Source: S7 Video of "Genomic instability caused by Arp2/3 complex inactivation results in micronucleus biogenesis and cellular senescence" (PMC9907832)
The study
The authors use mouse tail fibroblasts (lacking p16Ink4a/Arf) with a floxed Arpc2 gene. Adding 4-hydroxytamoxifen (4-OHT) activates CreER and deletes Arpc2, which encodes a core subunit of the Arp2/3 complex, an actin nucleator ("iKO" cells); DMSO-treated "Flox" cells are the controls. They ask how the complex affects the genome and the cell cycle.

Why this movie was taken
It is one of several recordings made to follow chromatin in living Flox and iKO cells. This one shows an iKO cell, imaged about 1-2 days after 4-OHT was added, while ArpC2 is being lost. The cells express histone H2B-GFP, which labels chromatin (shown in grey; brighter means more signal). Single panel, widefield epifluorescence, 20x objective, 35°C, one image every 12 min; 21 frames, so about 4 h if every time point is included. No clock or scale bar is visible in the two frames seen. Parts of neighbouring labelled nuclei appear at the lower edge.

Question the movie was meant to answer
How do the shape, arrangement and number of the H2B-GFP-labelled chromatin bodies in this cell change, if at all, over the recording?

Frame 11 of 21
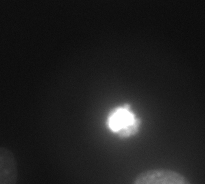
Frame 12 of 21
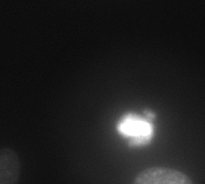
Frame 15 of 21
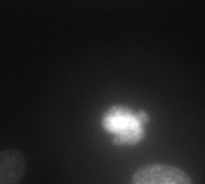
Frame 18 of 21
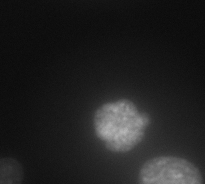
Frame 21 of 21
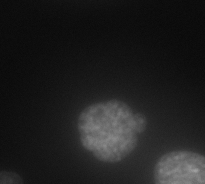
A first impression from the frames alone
The cell builds a bar-like plate, then leaves mitosis as one nucleus with no resolved anaphase. Seen: after a long disordered prometaphase, the chromosomes form a compact bar that stays densely packed for about three frames (12-14). It then loosens in place into one lobed nucleus, and no second daughter set appears by frame 21. Known: slippage from a long arrest often starts from scattered chromosomes, whereas a satisfied checkpoint normally leads to sister separation. Inference: exit after apparent alignment raises a third option besides plain slippage: anaphase may have been triggered, but sisters failed to part (cohesion, catenation or bridges) or the sets fell back together. Saturation and the 12 min interval could hide a brief separation.

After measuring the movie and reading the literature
Cell leaves mitosis as one undivided nucleus
One cell losing ArpC2 spends about two hours in mitosis, packs its chromosomes into one dense clump and returns to interphase as a single lobed nucleus with about 95% of its original DNA label, which the authors already report as premature mitotic exit.

What could not be tested comes first: the movie has no cyclin, securin, kinetochore or spindle marker, one focal plane and an image every 12 min. It can show that this cell did not divide, not why.

That it did not divide is clear. It enters mitosis between frames 2 and 3, shows a ring and uneven clumps to frame 10, contracts into a dense mass, and relaxes from about frame 15 into one lobed nucleus with a side lobe. In unsaturated frames the final nucleus keeps about 95% of the starting H2B-GFP; daughters in S1 and S3 each hold 0.43-0.45 of their parent by the same measure. All 3 of 3 premature-exit movies keep their label in one nucleus; 0 of 3 completed-mitosis movies opened end that way. These are the authors' examples and give no frequency.

The word plate is weaker. The mass is saturated in frames 12-14 and has a length-to-width ratio of 1.2-1.3 at half maximum, against 2.7 in Flox S1 and about 2 in S5. Yet plates in S3 and S4, which divided, have ratios of 1.5-1.7. The cell is smallest and roundest at frame 11, before the bar, and such a collapse precedes decondensation in 3 of 3 exits. I therefore lean, at about 50%, to chromatin clustering during exit, which is established in general.

Several measurements go against this. Flox S1 is also smallest at its true plate. At the highest threshold frame 9, not 11, is the minimum. The jump that goes with the collapse is missing in S6, and similar jumps occur at entry in dividing cells. Summed label falls in the collapse frames, so clipping or focus affects them. A blurred or tilted plate stays at about 35%.

The reader's third option, failed sister parting, is unsupported: no waist, no bridge, and clumps in frames 9-10 that are unequal parts of an older ring. SRBD1 loss shows a very brief pull before collapse; a pull that short could fall between frames here.

The paper already has the result. Fig 5B row 3 is this cell, the text says such cells failed to enter anaphase and returned with doubled chromatin, Fig 5E gives about 30% in iKO against 10% in Flox, and the discussion names checkpoint failure. Fig 7 shows only separated anaphases. What I add is the label balance and a caution about the plate, so interest is low.

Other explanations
1. True plate, thick through tilt or blur, then slippage (about 35%). FOR: elongated core for three frames; S3/S4 ratios similar; the paper names checkpoint failure. AGAINST: round collapse first, lobes outside the bar, no thin plate seen.
2. Anaphase triggered but sisters failed to part or fell back (about 10%). FOR: fixed iKO mitoses have broken DNA (Fig 5F); two clumps in frames 9-10 merge in frame 11; a pull lasting minutes fits between frames; saturation hides inner detail. AGAINST: clumps are unequal (217 and 138 px; 310 and 96 px) parts of a ring present since frame 4; the axis profile dips slightly in frame 9 and not in frame 10; no bridge or stretching. Completed iKO anaphases shown in Fig 7A separate as two masses.
3. Two nuclei stacked in depth (about 3%). Label would be conserved, so photometry does not exclude it; the single outline and texture in frames 17-21 speak against it. A daughter lost from the field is excluded by the label.
4. Stage jump, splice or scaling (<2%): neighbours do not make the jump, label conserved in frames 1-2 and 17-21.
5. Phototoxicity, H2B overload or background failure unrelated to ArpC2: cannot be excluded for one cell; about 10% of Flox cells do the same.

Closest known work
Nearest: PMC9907832 (opened), the same cell and same conclusion. Left as new: only a label balance for this cell and the caution that the bar is not clearly a plate.
PMC11830093 (opened, passages): SRBD1 loss; chromosomes align, are very briefly pulled apart, collapse together and decondense. Same end as the third option; differs in a visible pull, gene and cell type.
PMC6520610 (opened, passages): Arp2/3 inhibition impairs spindle, congression and plate, gives micronuclei; no single-nucleus exit in passages read.
PMC8786303 (opened, passages): review of chromosome clustering by Ki-67 at mitotic exit, including induced exit; no ArpC2.
PMC7231051 (opened, passages): topoisomerase II inhibition, anaphase errors or mitotic death; different outcome.
PMC3149067 (opened, searched words not found): abstract says long metaphase arrest scatters chromosomes; here they tighten.
PMC9340479 (abstract only): defines slippage with unsegregated chromosomes.

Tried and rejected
Waist or double peak in frames 11-18: no clear one, limited by clipping in 11-16. Frames 9-10 as brief anaphase: not supported. Missing daughter: rejected by label, with dividing cells as control. Stage jump: rejected by neighbours' edges; the registration in a check was inadequate alone. Collapse plus jump as a marker of exit: rejected, since S6 lacks the jump and dividing cells S1 and S3 show jumps at entry. Photometry in saturated frames: not used; it falls in S1 too. First integration let the neighbour into the mask and was replaced by a check. My first report gave the frame 10-12 shift as 28 px and attributed a shift to the S6 collapse; both are corrected here (about 30 px; S6 3 px).

